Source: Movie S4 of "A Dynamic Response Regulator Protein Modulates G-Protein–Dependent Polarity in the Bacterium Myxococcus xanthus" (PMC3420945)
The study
The authors examine how three proteins, RomR (a response regulator), MglA (a small Ras-like G-protein) and MglB (its GTPase-activating protein), relate to one another in the control of cell polarity, movement and reversals. They compare the behaviour of single, double and triple deletion mutants.

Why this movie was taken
It is one of a set of live recordings of different mutants on hard (1.5%) agar, a surface on which isolated cells are used to assay A-motility (S-motility is inefficient there). The strain is the romR mglB mglA triple mutant. Single panel, greyscale transmitted light, probably phase contrast; cells are the dark rods on a pale background. No fluorescent marker is indicated. The caption gives one image every 30 s for 20 min in total, but the file has 26 frames, so the exact duration is uncertain. No clock or scale bar is visible.

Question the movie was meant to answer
How do individual cells of this mutant behave on hard agar over time, in terms of displacement, direction and reversals, if any?

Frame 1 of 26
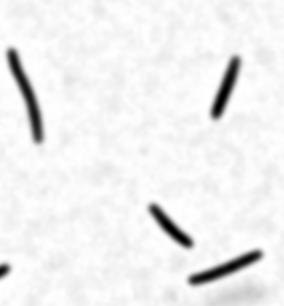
Myxococcus xanthus cells are flexible rods that glide along their long axis without flagella. From other work, A-motility is powered by Agl-Glt complexes that assemble at the leading pole, carry force through adhesion sites to the surface, and come apart toward the rear. In wild type, MglA-GTP at the leading pole switches this machinery on, MglB at the lagging pole drives GTP hydrolysis and keeps active MglA away, and RomR, most abundant at the lagging pole, helps bring MglA to the poles. Frz signalling swaps these identities, so the cell reverses.

This strain lacks all three proteins. The test is whether loss of RomR and MglB matters once MglA is gone. If MglA is the indispensable output, these cells should stay put; if they glide, something can bypass it.

At the start, four whole rods and one pole of a fifth lie apart on hard agar, so any displacement should come from each cell itself, not from neighbours or S-motility. The rods are intact and gently curved, with no swelling or rounding, so losing the polarity module has not grossly altered cell shape. The longest rod is probably further through its growth cycle. One still image cannot show motion, and neither pole looks different from the other, so front and rear cannot be assigned.

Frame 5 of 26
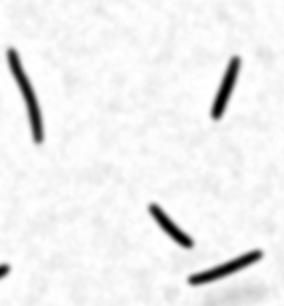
The triple mutant's cells are not gliding: over about two minutes (if frames are 30 s apart), every rod keeps its position, its angle and even its bend. From other work, wild-type cells on hard agar cover a few micrometres per minute, so one should have advanced by a good part of its own length in this time.

The poles also do not shift back and forth between successive frames, which argues against cells that drive but reverse too often to get anywhere. Oscillations that are very small or faster than the sampling could still be missed; older work described such jerky reversals in mglA mutants.

The simplest reading is that, without MglA, Agl-Glt complexes are not assembled or engaged to push on the surface, and that removing RomR and MglB does not restore this. Wild-type cells also pause, and poor viability or a drying surface could stop cells too, so the longer record matters.

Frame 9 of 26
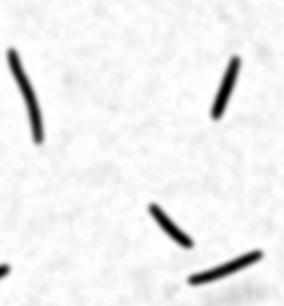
The triple mutant's cells remain stalled: through about four minutes in total (if frames are 30 s apart), none of the rods advances, backs up or turns, and each keeps its bend. Pausing now explains this less well, because pauses in separate wild-type cells are not expected to coincide for this long, whereas a missing activator would hold every cell at once. A shared cause such as a dry surface or poor viability is still possible.

The poles add a little. Neither end of any cell swings or is tugged sideways, even in the two neighbours whose ends lie close together, so there is no sign of a type IV pilus pulling on one pole or of motors bending the body locally. The rods probably just rest on the agar, held passively along their length. That fits MglA acting downstream of RomR and MglB, though this strain alone cannot establish the order.

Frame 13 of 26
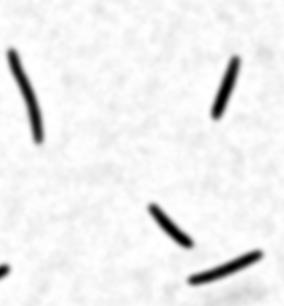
The triple mutant's cells are still not gliding about six minutes in (if frames are 30 s apart): every rod, including the pole of the fifth cell, holds its place, angle and bend. Even weak, persistent drive should have added up by now, so any remaining propulsion must be extremely slow, or must cancel out below what these frames resolve.

Reversal cannot really be scored here. From other work, wild-type cells on hard agar reverse about every 7 to 20 minutes, depending on strain and conditions (PMC3000849), but a reversal is seen as a change of gliding direction, and these cells have none to change. Frz signalling may still be active, with no polarity module to act on.

Cell length does not yet tell us whether the cells are alive. M. xanthus takes several hours to double, so growth over this interval would be only one or two percent, too little to judge by eye.

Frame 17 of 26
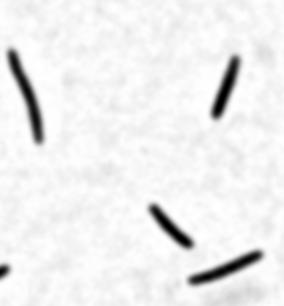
The triple mutant's cells have still not moved by about eight minutes in (if frames are 30 s apart). All four whole rods and the visible pole of the fifth keep their place, angle and bend, and no cell starts, even briefly, in any of the frames since the last note. This weakens the idea of a motor that switches on occasionally without its activator, since short runs would leave a cell displaced unless it returned exactly to its start.

What the movie cannot separate is Agl-Glt complexes that never assemble from complexes that assemble but fail to grip or push; that would need a labelled motor protein. The telling comparison is the romR mglB double mutant, which keeps MglA. In the companion recording of that strain the cells make little net progress, but they shuttle back and forth along their long axes by up to about half a cell width, a movement absent here. From other work, romR mglB cells hyper-reverse while mglA cells are non-motile (PMC3441718). Losing MglA therefore probably removes the drive itself, rather than only its direction.

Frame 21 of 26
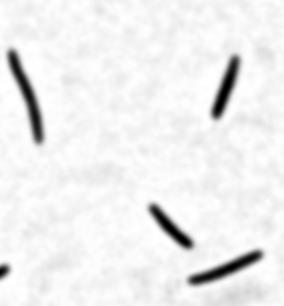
The triple mutant's cells remain arrested about ten minutes in (if frames are 30 s apart): the four whole rods and the visible pole of the fifth show no gliding, turn or change of bend, only a slight creep of less than a tenth of a cell width that goes sideways in one cell and so does not look like gliding. Wild-type cells reverse every 7 to 20 minutes in other work (PMC3000849), so a block tied to one phase of a Frz-driven polarity cycle should by now have lifted in at least some cells.

A stalemate between motors driving from both poles is also a poor fit. Cells lacking only MglB can keep active MglA at both poles, yet in the companion recording such a cell glides about its own length and swings back, the pendulum motion described for that mutant (PMC6876712). Lacking MglA as well, the cells here do not even rock. Absent or disengaged propulsion remains the simpler explanation, although a viability problem specific to this preparation is not excluded.

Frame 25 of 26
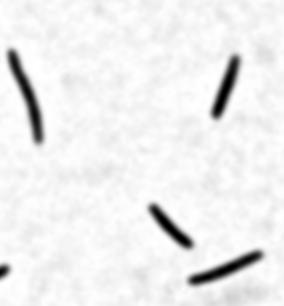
The triple mutant's cells end this stretch as they began, with no gliding, turning or bending in any of the four whole rods or the visible pole of the fifth. That is about twelve minutes at 30 s per frame. The companion recordings with the same caption hold 40 frames, the full 20 min, so this file is probably a shorter record at the same interval.

For this small group of cells, the answer is no gliding, hence no direction and no reversals to count. Biologically, removing MglB, the brake on MglA, and RomR, which helps place it, does not let the A-motility machinery run without MglA. This is what one expects if both proteins act through MglA: the GAP has no GTPase left to switch off, and RomR none to bring to a pole. The result says little about S-motility, because pili pull poorly on this hard surface even in wild type.

An mglB cell glides and reverses in a companion recording on hard agar, so that type of surface permits A-motility. Whether this particular preparation was fully viable is not tested directly.

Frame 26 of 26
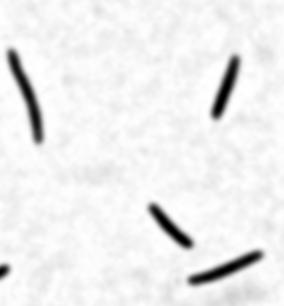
The triple mutant's cells end the recording still arrested: between the last two frames no rod advances, turns or flexes, and the pole of the fifth cell has neither entered further nor withdrawn. Only the bare agar between cells flickers, which is not cell activity.

No other cell has glided into view in any of the frames examined, which agrees weakly with the arrest extending beyond these five cells, though at this low density few arrivals would be expected anyway. The lasting picture is of intact rods without detectable propulsion, probably because the Agl-Glt machinery is not assembled or engaged without MglA. Losing RomR and MglB as well opens no visible bypass, consistent with both acting through MglA. Five cells and no motile control in this movie leave that as an inference.

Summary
From other work, Myxococcus xanthus glides by A-motility when MglA-GTP, at the leading pole, turns on Agl-Glt complexes that push against the surface. MglB, the GTPase-activating protein, keeps active MglA away from the lagging pole, RomR helps bring MglA to the poles, and Frz signalling swaps the poles to reverse the cell. This strain lacks all three polarity proteins.

Throughout the movie, the four whole cells and the visible pole of a fifth stayed where they began, within about a tenth of a cell width, with the same orientation and bend. The record is about 12.5 min at 30 s per frame; companion recordings with the same caption hold 40 frames for 20 min, so this file is probably a shorter record at the same interval. No cell started, paused or changed direction; the arrest was complete from the first frames. Propulsion is probably not assembled or engaged without MglA, and losing RomR and MglB did not restore it. In companion recordings on hard agar, an mglB cell glides about its own length and reverses roughly every 5 min, while romR mglB cells shuttle on the spot. That type of surface therefore permits movement, though viability of this preparation was not tested.

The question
These mutant cells show no gliding, so they have no direction of travel and no reversals to score. Frames 1, 9, 17, 21 and 26 show it best: each rod keeps its place, angle and curve from first to last.

The movie answers clearly for the behaviour of these few cells. Oscillations faster than the sampling, or much smaller than a cell width, could be missed, but shuttling like that of the romR mglB double mutant, up to about half a cell width along the long axis, would have been seen. It answers only partly for the strain, with five cells. The comparison with that double mutant points to loss of MglA as the change that removes the remaining drive. This agrees with other work, in which mglA mutants are non-motile and mglA is epistatic to romR (PMC3441718), and cells lacking both MglA and MglB do not move singly on 1.5% agarose (PMC3000849). How the motor fails is not shown.

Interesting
First, the longest cell is roughly 1.7 times the shortest, yet shows no clear constriction. It may be approaching division. The spread, about 23% of the mean, is close to that reported for wild type (8.0 ± 1.8 µm, PMC7993993), so altered division need not be invoked. Length distributions and FtsZ labelling would test it.

Second, three of the four whole cells lengthen by about 1 to 2% over the movie with almost no widening, while the longest does not. This may be slow growth, which would argue that the cells are alive; a small change in focus or contrast could contribute, so confidence is low. A record over hours, or a viability stain, would tell.

Third, bent cells hold their curves for the whole recording. Passive adhesion, perhaps through slime, could pin them against their elastic tendency to straighten; some curvature may instead belong to the wall. The persistence is clear, the cause a guess. Lifting cells into liquid, or staining slime, would separate these.

Fourth, the longest cell creeps slowly along its axis by rather less than a tenth of a cell width and does not fully return by frame 26. The two lower whole cells shift slightly in the same direction, one of them sideways, which gliding would not do. Settling of the agar or slight drift is more likely than residual drive. Finer tracking against killed cells would tell.

